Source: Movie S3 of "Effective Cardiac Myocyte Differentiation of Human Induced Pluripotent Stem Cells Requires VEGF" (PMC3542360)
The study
The authors apply a growth-factor protocol to hiPSC monolayers on Matrigel (Activin A and BMP-4 for 24 h, then VEGF for 72 h, then RPMI1640 with complete B27) and examine the resulting cells by gene expression, immunostaining, flow cytometry, electrophysiology and filming.

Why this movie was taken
It is the last of three movies of the line UCBiPS7 (human cord blood mononuclear cells reprogrammed with lentivirus, transgene integrated), filmed at successive ages of the culture; another line is filmed in separate movies. The age here is roughly three weeks after differentiation began (estimated from the text). Single panel with black side bars, magnification 25x. No fluorescent marker is described for this movie; it appears to be transmitted light, so colours are not reporters. No drug or stimulus is mentioned. Frame interval, real duration and scale bar are not given.

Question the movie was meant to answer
Does the cell sheet show any movement at this age and, if so, where in the field, how extensive is it and with what timing?

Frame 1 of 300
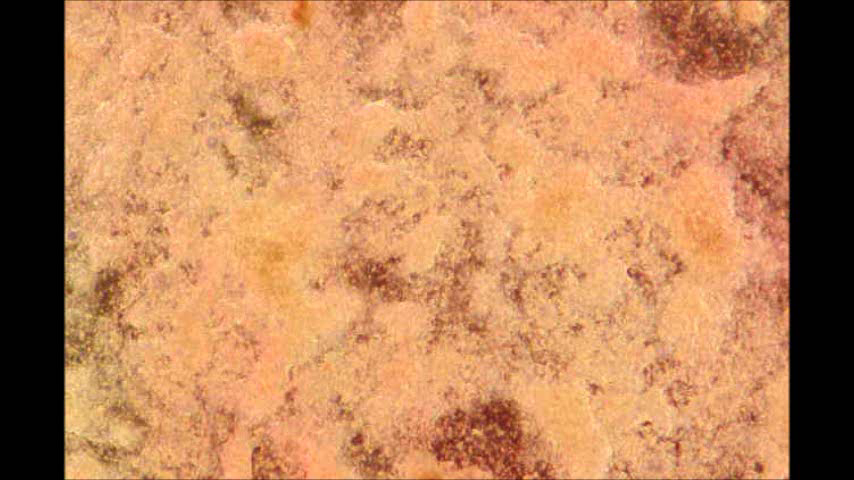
The hiPSC monolayer has had about three weeks to turn into a mixed cardiac culture. Activin A and BMP-4 push pluripotent cells toward mesoderm, VEGF then supports cardiovascular progenitors, and B27 medium sustains what matures. In other hiPSC cultures, the resulting myocytes fire spontaneously: membrane currents and calcium cycling within the cell bring them to threshold, calcium enters through L-type channels and triggers release from the sarcoplasmic reticulum, and myosin shortens the sarcomeres. Gap junctions pass the action potential between neighbours, so coupled myocytes twitch together and drag along any non-contracting cells attached to them. The filming asks whether this sheet moves unstimulated, and whether any movement is confined to separate foci or shared across the field, as electrical coupling would allow.

At this moment the cells form a confluent, uneven layer in which individual borders cannot be resolved. Smoother, more translucent expanses lie between granular, light-blocking patches and a few dense mounds, probably multilayered cells mixed with dead cells and debris. Without a marker, transmitted light cannot tell which regions are myocytes, and density alone does not identify them. A single frame also cannot show contraction, so this is only a positional reference, possibly caught at rest or mid-beat.

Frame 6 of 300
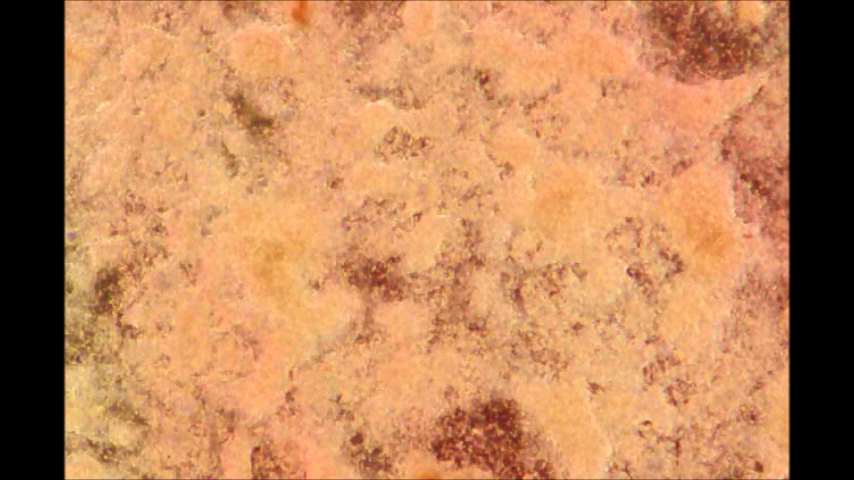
Two large territories of the sheet are in opposite phases of a beat, so contraction is already regional and out of step. Around the larger central granular cluster the tissue starts displaced and recoils within about four frames, as expected if myocytes there were caught late in a twitch. Meanwhile the tissue around the paired dense masses at the field's edge contracts, reaching its peak by about frame 6. The oblique boundary between those masses sharpens into a crease as attached cells are pulled, and a thin strip along the opposite margin also moves.

The excursions are tiny, at most about 0.2% of the field's width, so they are hard to see by eye. The whole image also settles slightly, but the dense mounds, which do not beat, share that shift, whereas the regional movements differ from it. The opposite phases suggest that excitation reaches the two territories at different times; a second cycle is needed to show a rhythm and an order.

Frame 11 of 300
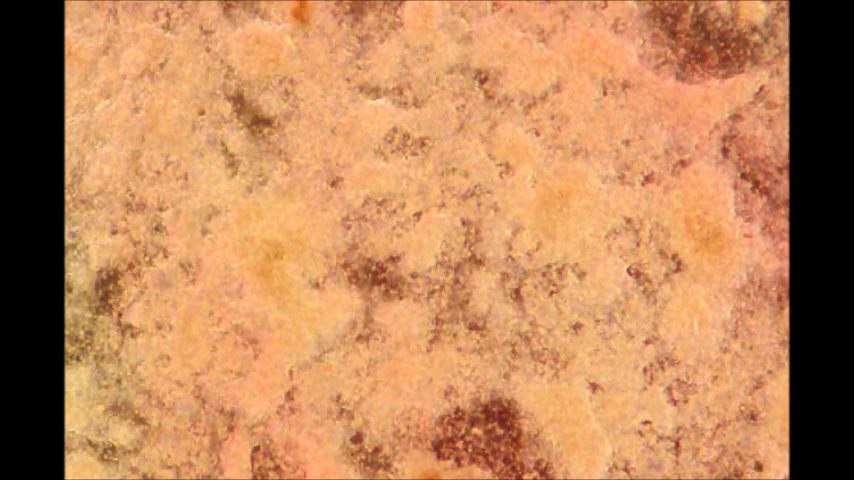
The territory around the paired dense masses passes from contraction into relaxation. Tissue beside the crease stays drawn in until about frame 9, then recoils, so by frame 11 the crease softens into a diffuse boundary and the bright rim facing the dense tissue becomes less distinct. The rest of that territory and the strip along the opposite margin let go over the same frames, while the region around the central cluster has already come to rest.

The crease has therefore formed and faded with movement of the tissue, which makes a twitch more likely than a gain in image sharpness. In cardiac myocytes, relaxation follows when SERCA returns calcium to the sarcoplasmic reticulum and Na⁺/Ca²⁺ exchange expels some, so cross-bridges detach and the stretched tissue recoils. Calcium itself is not reported here, and a second cycle in the same place would be needed to show rhythmic beating.

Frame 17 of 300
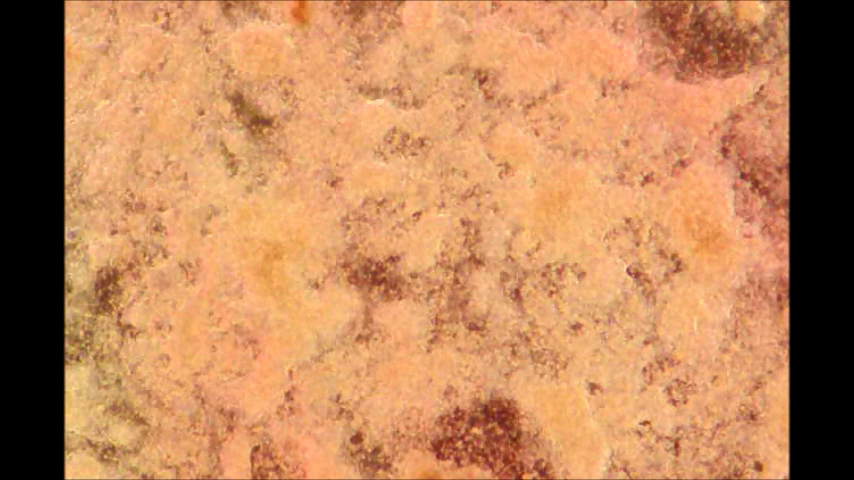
Most of the sheet rests between beats while one small group contracts on its own. The territory around the paired dense masses finishes recoiling by about frame 13 and the tissue around the central cluster stays relaxed. Just then, the granular band along one flank of the rounded dense mound shifts, nearing its peak at about frames 15-17. The mound itself stays put, so the force probably comes from myocytes in the thinner tissue beside it and not from the dense mass.

Myocytes in the resting territories are probably in diastole, with cytosolic calcium low and membrane potential drifting toward threshold or waiting for a neighbour's impulse. The flank group could be a focus that fires by itself, or a late point on the path of the previous beat; one contraction cannot separate these. Its beat begins while both large territories are at or near rest, so the sheet does not contract as a single unit.

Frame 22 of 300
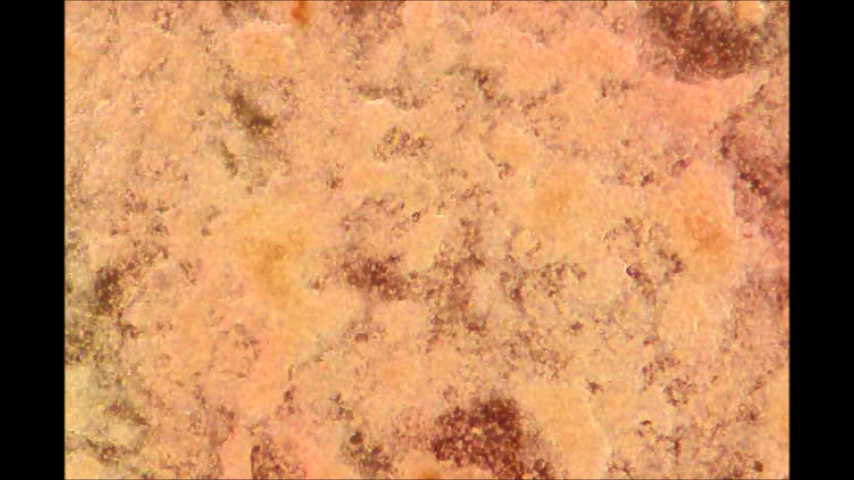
The whole territory around the larger central cluster now contracts, about seven frames after the group beside the dense mound, while the tissue around the paired dense masses is still at rest. Movement starts at about frame 19 and is near its peak at frame 22, with tissue drawn from all sides toward a region beside the central cluster. The strand of dark grains running down from the cluster thins and pales, its lower grain stands out, and the adjoining lobe loses its crisp margin because they lie within the moving layer.

Inward movement toward an interior point is what shortening myocytes would produce, and neither compression nor focus drift would give that pattern. Almost all of this territory moves within two or three frames, as expected if gap junctions couple its myocytes closely; attached non-contracting cells would be dragged along. The delay after the flank group would fit an impulse passing slowly between the two, but a single sequence cannot show that one triggers the other.

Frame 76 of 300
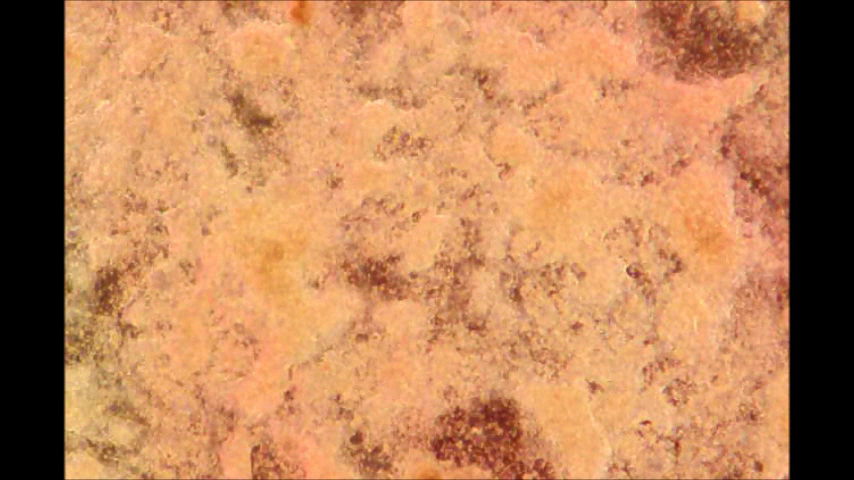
The sheet beats rhythmically in a fixed order. The central territory contracts near frames 23, 45 and 76, and the strand below the cluster thins each time. The territory around the paired dense masses follows about five frames after the first two, near 28 and 50, and had not yet followed the third at frame 76. The group on the mound's flank leads the later two, near 37 and 67. Each twitch lasts only about six frames at half height, so the short thinning is systole and the long steady phase diastole.

One pause is longer: the flank group waits about 30 frames instead of 21 and the central territory waits 31, keeping its lag of about eight frames. This is what a downstream territory driven by the flank group, or by a shared source, would do. In other cardiac cultures, an impulse crosses gap junctions and slows where few myocytes connect. A small corner group beyond the flank twitches near 26 and 66, the second time without the large territory beside it, so it can contract separately.

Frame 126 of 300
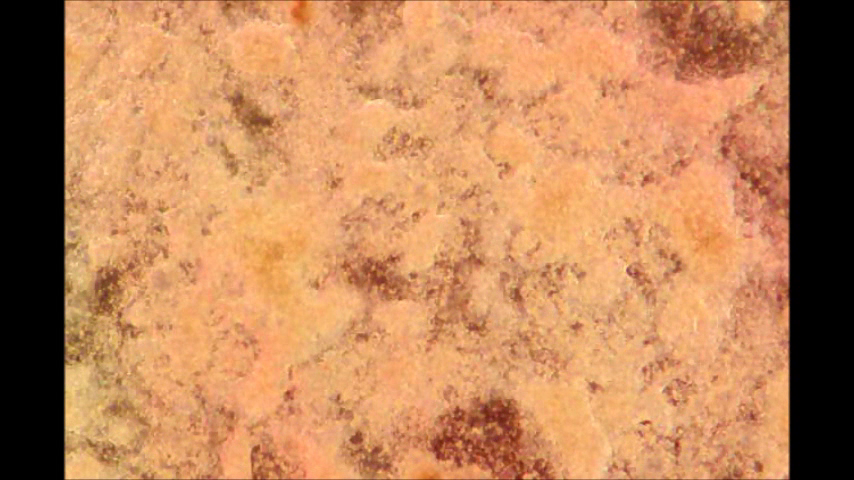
The sheet keeps beating in the same order and its rhythm speeds up. As the central territory relaxes from its beat at frame 76, the territory around the paired dense masses contracts near frame 81, together with the strip along the opposite margin. The flank group then fires near 97 and 119, the central territory near 104 and 126, and the outer territory near 109. The driving interval shortens from about 30 frames to 22, and the central territory keeps its lag of seven to eight frames.

A shorter interval with an unchanged lag points to a change in how often the source fires, probably in pacemaker currents or calcium cycling, and not to a change in conduction. The tissue recoils to nearly the same place after every twitch, so adhesion to Matrigel and links between neighbours hold the sheet's arrangement. The corner group twitches once, near 109, alongside the outer territory; whether it is driven or fires by itself cannot be told here.

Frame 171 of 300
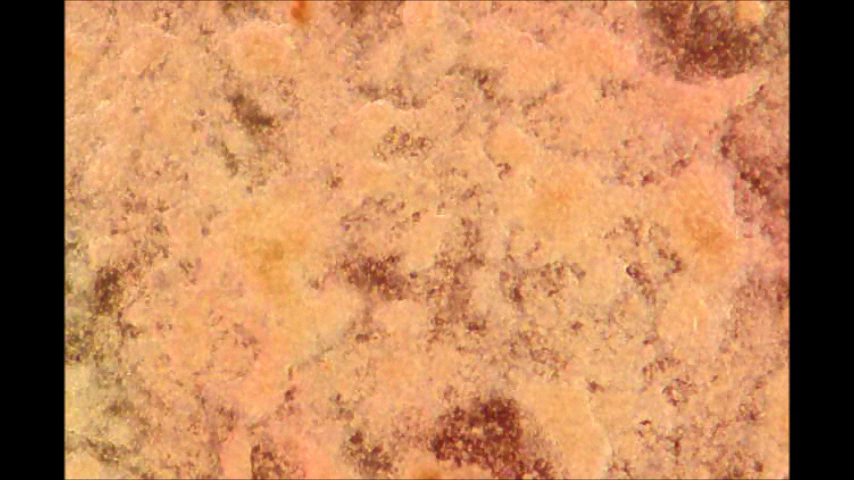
The beat has settled into a steady rhythm of about 22 frames. The flank group contracts near frames 141 and 162, the central territory near 126, 148 and 170, and the territory around the paired dense masses near 132 and 153. At frame 171 the central territory has just passed its peak and the outer one has yet to follow. The smooth lobe beneath the central cluster changes its rim because its own territory is shortening.

Two clearly separated contraction times, each shared by a broad area, suggest well-coupled territories joined through a slower connection. Non-contracting cells, thin bridges of myocytes or sparse gap junctions could cause the delay, but none of these is labelled. The corner group twitches only once, near 152, although the sheet beats twice. It could be blocked on alternate impulses or have a slower pacemaker of its own. The excursions remain very small, so weak force or stiff attached tissue still limits shortening.

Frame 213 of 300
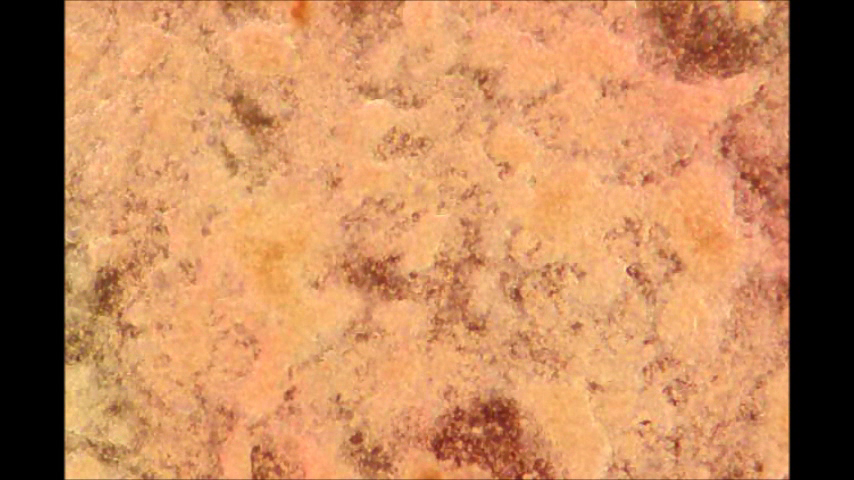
The sheet holds its rhythm and its order of contraction. The territory around the paired dense masses completes the earlier beat near frame 175. The flank group then fires near 184 and 205, the central territory near 191 and 213, and the outer territory near 196, all at intervals of 21-22 frames. At frame 213 the strand is thin and its lower grain round because the central territory is at peak shortening. Grains and creases elsewhere in that territory change at the same moment because they share the contraction.

The central and outer territories each contract once per beat of the flank group, with lags that hardly change. That is better explained by a conducted impulse than by separate foci drifting past one another, although voltage is not recorded. The corner group again twitches on only one of the two beats, near 195, about 43 frames after its last. This fits two-to-one conduction from the sheet, but a slower local pacemaker at nearly half the rate would look similar.

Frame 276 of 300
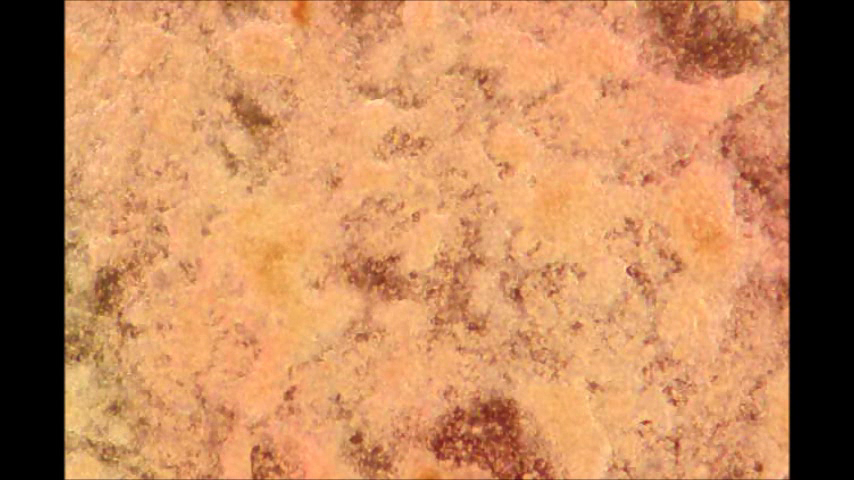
The flank-to-centre-to-outer sequence repeats on every beat, but one part of the sheet's margin now misses a contraction. The flank group fires near frames 226, 248 and 269, and the central territory near 235 and 256. The territory around the paired dense masses contracts near 218, 240 and 262. By frame 276 the central territory is shortening again, so the lobe between the granular clusters tilts, its tip crease dims and its flank stays distinct.

The thin strip along the opposite margin usually contracts about five frames after the central territory. It does so near 218 and 260 but not near 240, although the tissue next to it beats normally. The impulse probably failed to enter the strip once, as may happen where few coupled myocytes must excite a larger or more loaded area. In patterned hiPSC-derived atrial-like myocytes, rapid pacing produced regional and two-to-one block (PMC6610482); whether the same cause applies here is a guess. Recoil remains complete enough that the sheet's arrangement is unchanged.

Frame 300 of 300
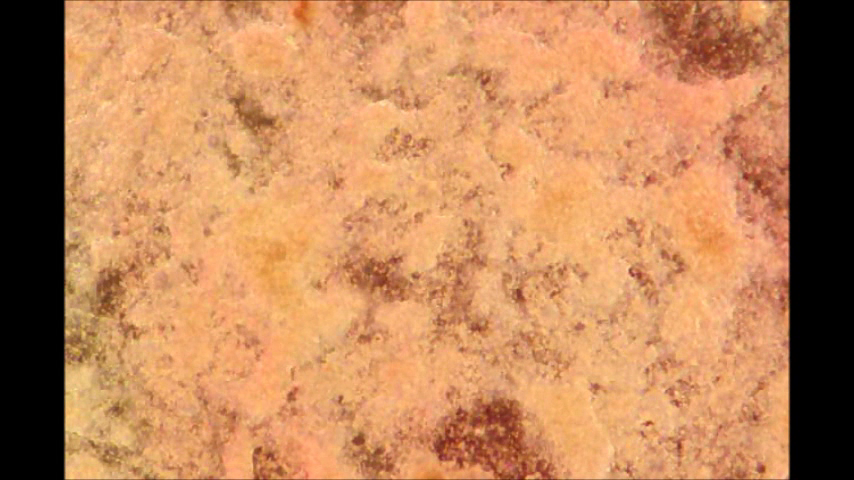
The last complete beat stays confined to part of the sheet. The central territory peaks near frame 278 and the strip along its far margin follows near 281. The territory around the paired dense masses should contract near 284, but it stays at rest, apart from slight movement as the corner group twitches near 280. The impulse therefore probably failed at the connection between the two large territories, or reached cells that could not yet be excited again.

The flank group still fires on time, near 290, and the central territory begins another contraction by about frame 296. A beat in the outer territory is therefore not needed to start the next cycle, which argues against one wave circling through that territory and favours a source in or near the flank tissue, possibly outside the field. From frame 294 the whole image also jumps sideways, carrying even the mounds that do not beat, so the displaced grains at frame 300 mostly record movement of the dish or microscope. Voltage or calcium recording would be needed to locate the block.

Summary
The hiPSC-derived sheet beats rhythmically across most of the field, with excursions of at most about 0.2% of its width. Tissue on one flank of the rounded dense mound contracts first. The large territory around the central cluster follows seven to nine frames later, drawn inward toward a point beside the cluster. The territory around the paired dense masses and a strip along the opposite margin follow after about five more. Most tissue returns close to its starting place after each beat, while the dense mounds hardly move. Two failures break the pattern: the marginal strip misses a beat near frame 240, and the territory around the paired dense masses misses one near 284. Early and late jolts of the whole image are not contraction.

In other cardiac cultures, such beats arise when spontaneous depolarisation admits calcium, the sarcoplasmic reticulum releases more, and myosin shortens sarcomeres; calcium removal then allows recoil. Gap junctions would explain the ordered spread, and attached tissue is probably dragged passively. Neither voltage nor calcium is recorded here.

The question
Yes, the sheet moves. About nine tenths of the tracked field moves detectably. The central territory beats near frames 23, 45, 76, 104, 126, 148, 170, 191, 213, 235, 256 and 278, after a beat already under way at frame 1, with another beginning as the movie ends. Intervals are 22, 31 and 28 frames, then a steady 21-22. The territory around the paired dense masses beats from about frame 6 to 262, and the flank group from 15 to 290. A corner group twitches at 26, 66, 109, 152, 195, 238 and 280, about half as often. Inward movement, regional delays and uneven early intervals rule out compression as the main cause. Other movies from the same study, tracked the same way, have different periods. Without the frame interval, no rate in seconds can be given.

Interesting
First, the flank group leads the central territory by a nearly constant lag even when its own interval varies from 21 to 30 frames, and it fires on time after the territory around the paired dense masses misses its beat. A pacemaker in or near the flank tissue is the simplest explanation, moderate confidence; the true source could lie outside the field. Voltage mapping of a wider area, then ivabradine to test pacemaker current, would check it.

Second, conduction between territories appears fragile: delays are abrupt at their borders, and beats are sometimes lost there. Patterned hiPSC-derived atrial-like myocytes showed regional and two-to-one block when paced fast, and added fibroblasts made conduction fail at lower pacing rates (PMC6610482). Non-contracting cells could act similarly here, low confidence. Voltage mapping with slower and faster pacing, and connexin 43 and troponin staining of the borders, would test it.

Third, the corner group usually twitches about 11 frames after every second beat of the flank group, but near frame 66 it twitches almost together with the flank. Two-to-one conduction with an occasional escape beat, or an independent slow pacemaker, could explain this; low confidence. Cutting the tissue between them would distinguish the two.

Fourth, within the elongated dense patch crossed by the kymograph, one dark band fades while its neighbour darkens gradually. Repeated pulling could slowly resettle cells or debris, but focus drift or compression is equally plausible; low confidence. Longer uncompressed filming with fiducial beads, with and without blebbistatin, would distinguish these.

